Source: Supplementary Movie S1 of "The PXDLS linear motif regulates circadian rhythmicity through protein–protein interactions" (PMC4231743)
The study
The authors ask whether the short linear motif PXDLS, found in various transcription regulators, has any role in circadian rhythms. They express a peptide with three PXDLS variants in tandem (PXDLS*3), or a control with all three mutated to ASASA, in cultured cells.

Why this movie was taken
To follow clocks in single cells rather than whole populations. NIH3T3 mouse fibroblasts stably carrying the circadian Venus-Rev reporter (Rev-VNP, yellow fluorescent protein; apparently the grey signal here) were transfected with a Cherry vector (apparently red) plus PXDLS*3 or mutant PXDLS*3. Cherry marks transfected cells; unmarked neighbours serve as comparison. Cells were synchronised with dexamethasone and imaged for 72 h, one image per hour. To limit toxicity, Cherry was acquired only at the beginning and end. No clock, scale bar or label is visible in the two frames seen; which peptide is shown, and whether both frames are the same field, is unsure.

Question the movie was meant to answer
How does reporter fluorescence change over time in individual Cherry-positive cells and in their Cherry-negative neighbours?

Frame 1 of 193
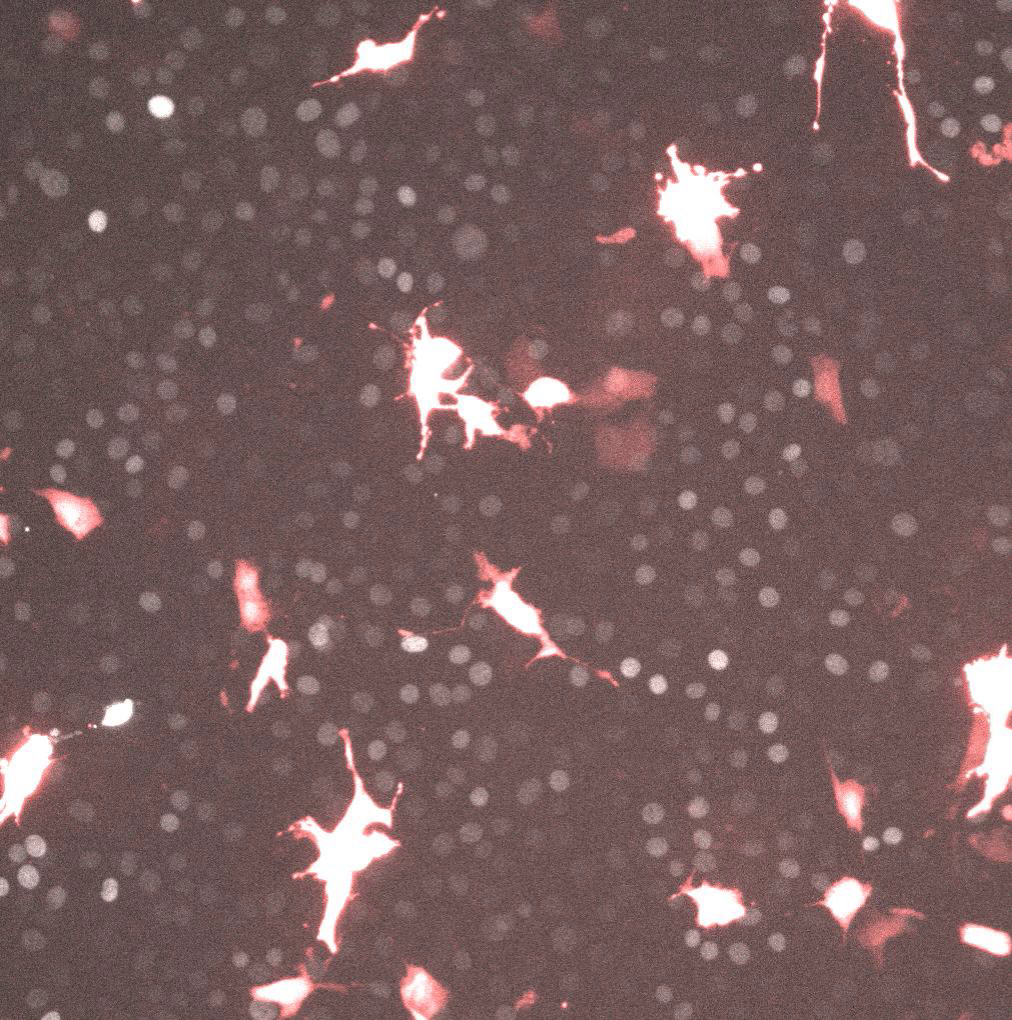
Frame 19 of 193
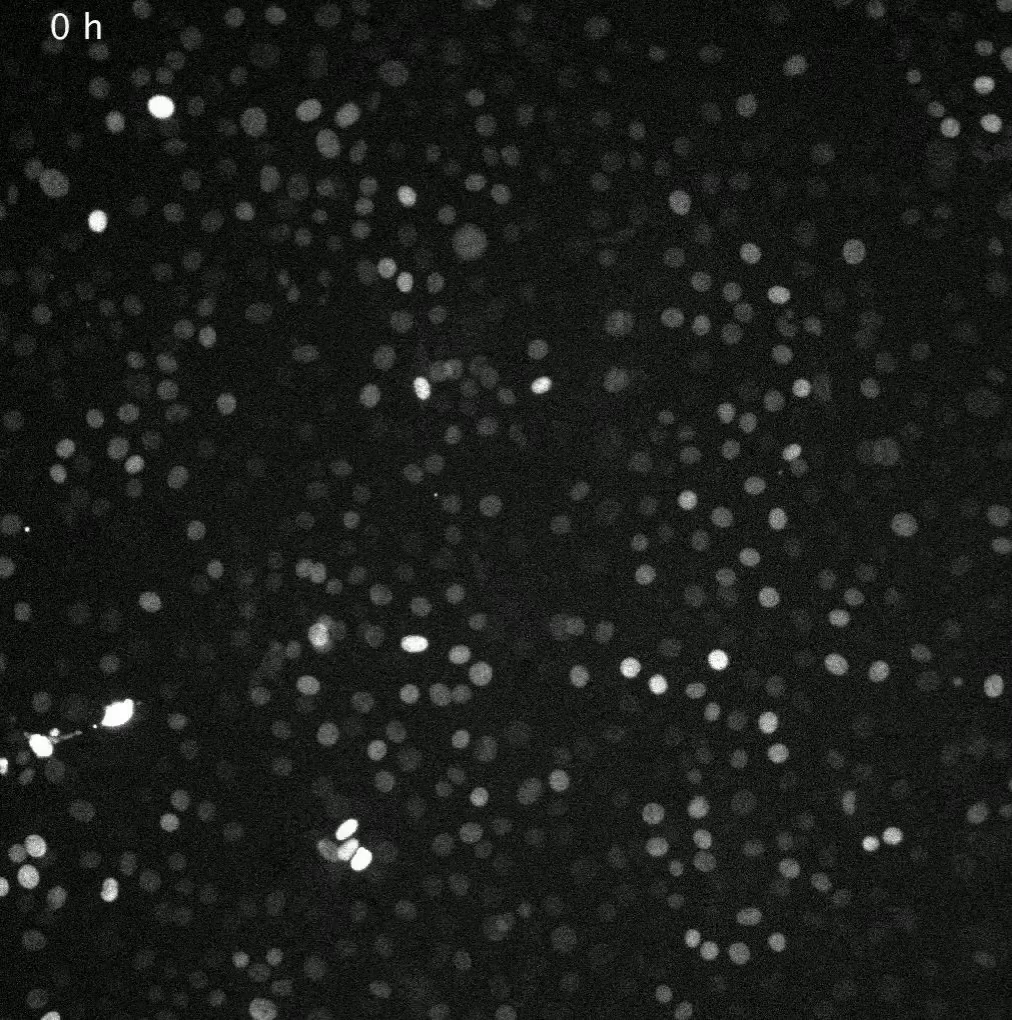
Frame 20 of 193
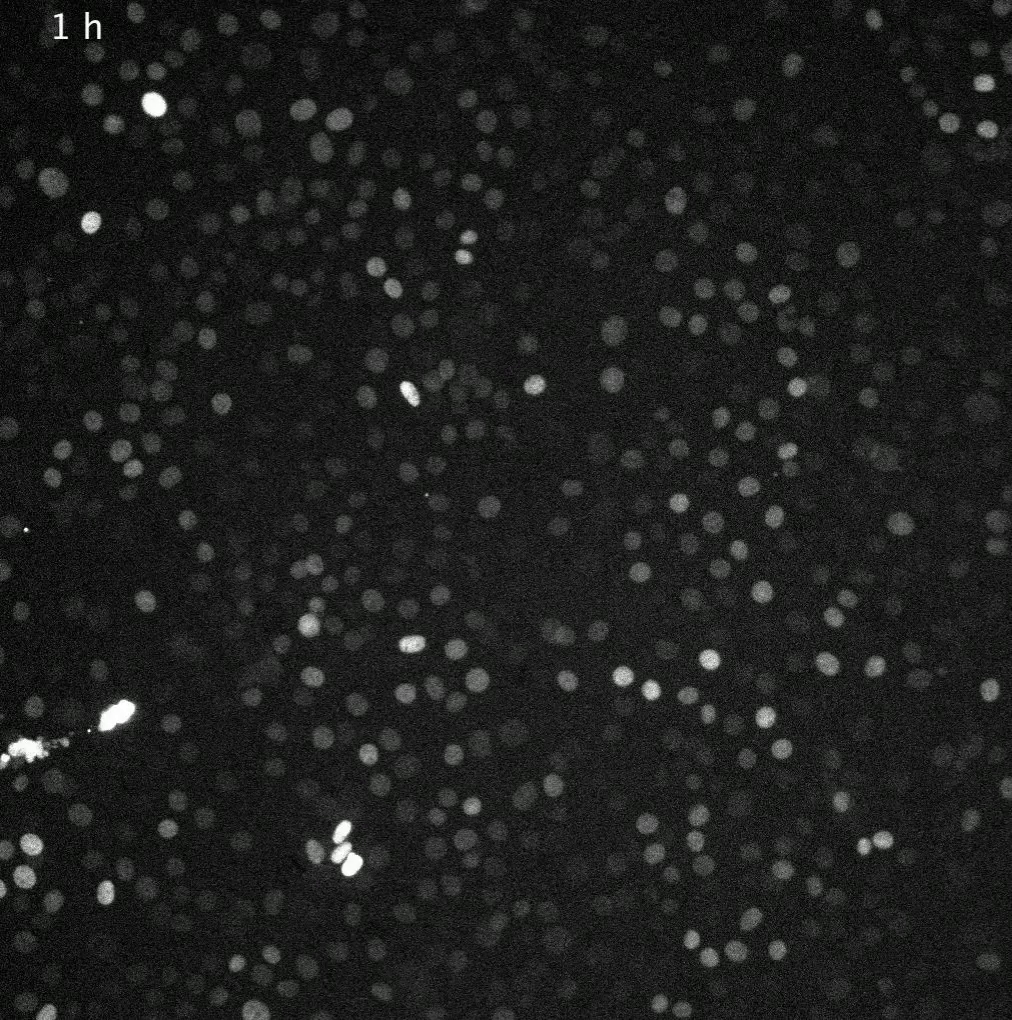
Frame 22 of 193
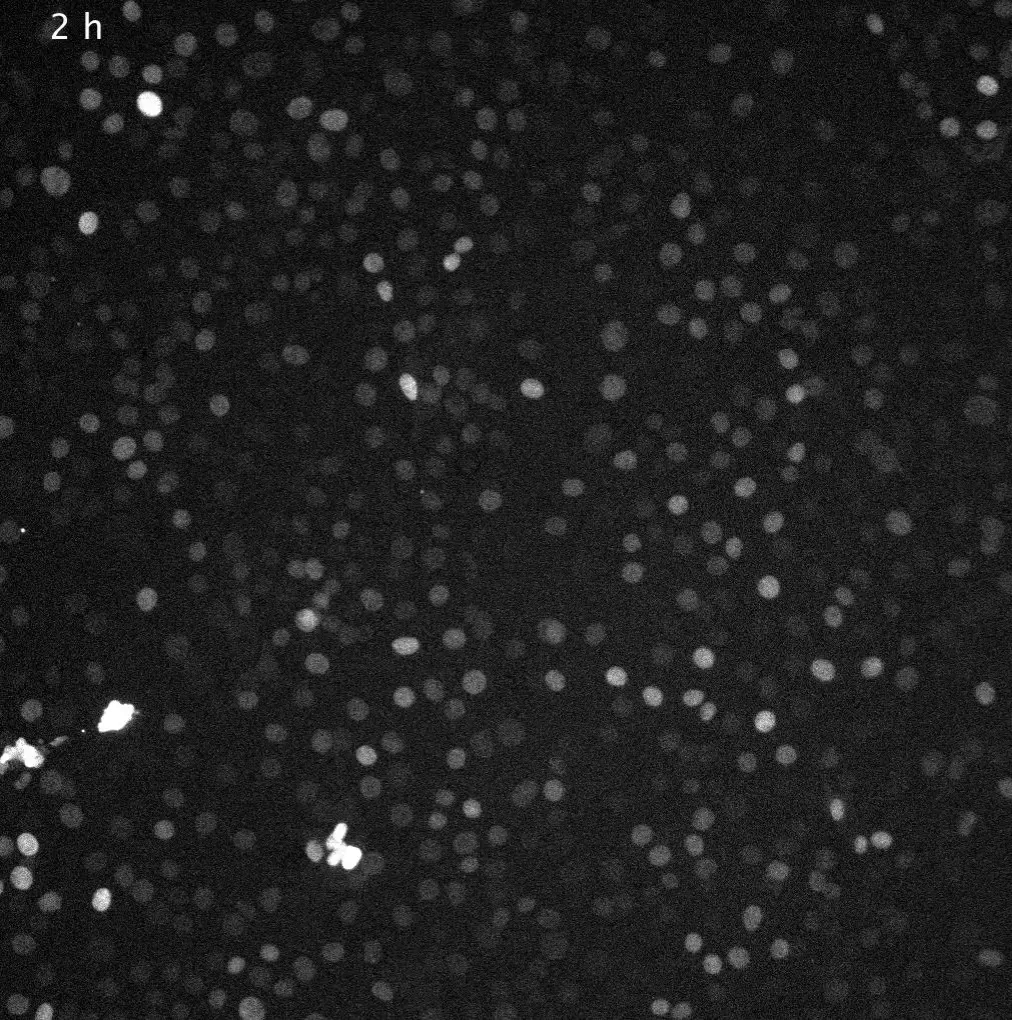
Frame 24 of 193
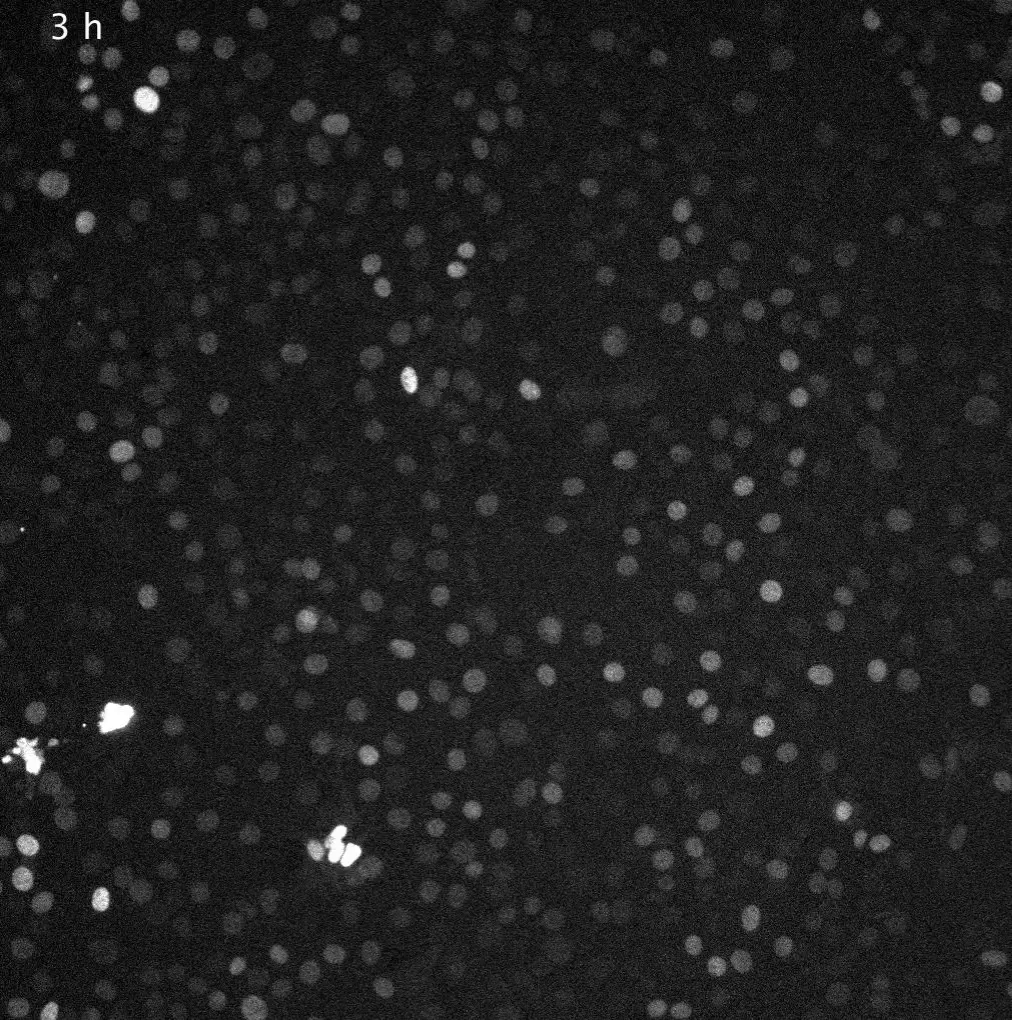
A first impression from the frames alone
Weak ring-like Cherry at the end lies where strong Cherry cells fragmented days earlier. Seen: three patches of weak Cherry rings and puncta in the last frame roughly overlie the central cluster, the branched lower-centre cell and the lower-left cell, whose bright bodies fragmented within about 19 h. Strong Cherry cells elsewhere still look filled. Inference: neighbours probably engulfed apoptotic debris and kept acid- and protease-resistant Cherry in lysosomes for more than two days. Some Cherry-positive cells at the endpoint may therefore never have been transfected, which would contaminate a marked-versus-unmarked clock comparison. Plasmid dilution in surviving descendants remains possible.

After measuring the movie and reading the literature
Dim red cells where marked cells burst
At all three places where brightly red-marked mouse fibroblasts were seen to break up early in one film, a patch of dim cells with red around their nuclei is found about three days later, perhaps because neighbours ate the debris, though uptake itself was not seen.

Uptake was not observed. Cherry was imaged only at the beginning and end, and there is no lysosome marker, engulfment blocker or separate label for untransfected cells. An unbiased test of one supporting feature also failed, as described below.

What is there is spatially clear in the main movie. Bright-nucleus cells at the centre, lower left and lower centre break up between about 4 and 19 h. Roughly three days later, dim red patches lie at 3 of 3 of these sites. They cover 0.34-0.53 of the surrounding area, against a mean of 0.06 around 16 other initial Cherry cells (p=0.001). The result holds over 18 settings (p=0.001-0.005), though one other cell, beside a bright survivor, reaches or exceeds the sites at small radius. Two later losses show little weak red around the points measured. The sites were known before testing.

By eye the patches contain rings, granules and bright bodies next to dark nuclear holes, while survivors are filled. In hand-picked rings the nucleus holds 0.21 of the surrounding red, against 0.68 in survivors. When nuclei were instead selected automatically, weak cells were no more nucleus-sparing at the end than at the start: 0.69 against 0.43 here, 0.68 against 0.68 in the other movie. I therefore do not claim that rings are an endpoint-only form. Ring holes have Venus on average, but only 3 of 14 are individually convincing.

The other movie also has such rings. Its link to deaths is not established: many start positions without a seen break-up score as high as the single mapped one, with halo light interfering.

The best explanation is still that neighbours took up debris. In the central patch 24-27 of 38 reporter nuclei had no visible Cherry at the start. NIH3T3 cells are known to engulf dead NIH3T3 cells, and mCherry survives in phagocyte lysosomes. The main rivals are a cell's own Cherry stored by autophagy, and debris resting on cells.

The paper does not discuss death or debris, and Figure 3 shows only Venus traces. Whether any dim cell entered those traces is unknown, so no error in the paper is shown. If the explanation is right, this is a new case of a known process, useful mainly as a caution about endpoint transfection markers.

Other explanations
1. Cells transfected weakly from the start, or that stopped expressing, and store their own Cherry by autophagy (about 20%). For: DsRed-type proteins persist in lysosomes; automatic measurement finds low nuclear ratios at the start too (7 of 13 below 0.5); faint cells may be below display at frame 1. Against: patches at 3 of 3 break-ups, and most other start cells leave little.
2. Debris lying on or under cells (about 10% as whole account). For: free bright bodies remain; Venus is clear in only 3 of 14 holes. Against: smooth rings with cell outlines.
3. Diluted descendants of transfected cells (about 4%). Not excluded by tracking, which was not possible through the dim phases; the founders at the sites fragment.
4. Re-transfection by released DNA (about 1%).
5. Pure display or registration artefact: registration within 0.2 px and visible cell structure argue against it for the patches, but display scaling may hide earlier faint rings.

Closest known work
Nearest: PMC6796833 (opened). Live NIH3T3 cells engulf apoptotic, necroptotic and pyroptotic NIH3T3 cells; engulfed L929 cells reach Lamp1 lysosomes. Same line and proposed process. Differs: induced death, added labelled corpses, hours. Left as new, if the explanation holds: an unplanned local case with a transfection marker still visible about three days later.
PMC11024195 (opened): mCherry of eaten corpses stays stable in phagocyte lysosomes.
PMC3931630 (opened): mRFP/mCherry persist in lysosomes.
PMC2726631 (opened): labels pass from implanted cells to macrophages and confound tracking.
PMC5712531 (opened): review, fibroblasts known as engulfers.
PMC11390485 (opened): hair follicle stem cells clear corpses.
PMC5141374, PMC5059468 (not opened): reporter transfer to host photoreceptors.

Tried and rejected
Automatic puncta for death sites: swamped by noise and nuclei. Automatic ring finder: fires on halos and noise, 281 hits in the other movie's frame 1, so its counts are not used as evidence of an increase. Start-versus-end nuclear exclusion: rejected after automatic selection showed no such difference, although automatic selection also picks halo and filled cells and misses Venus-dim rings. Site test in the other movie: not specific. Long-lag registration unreliable. Total Cherry not compared because of saturation and rescaling.

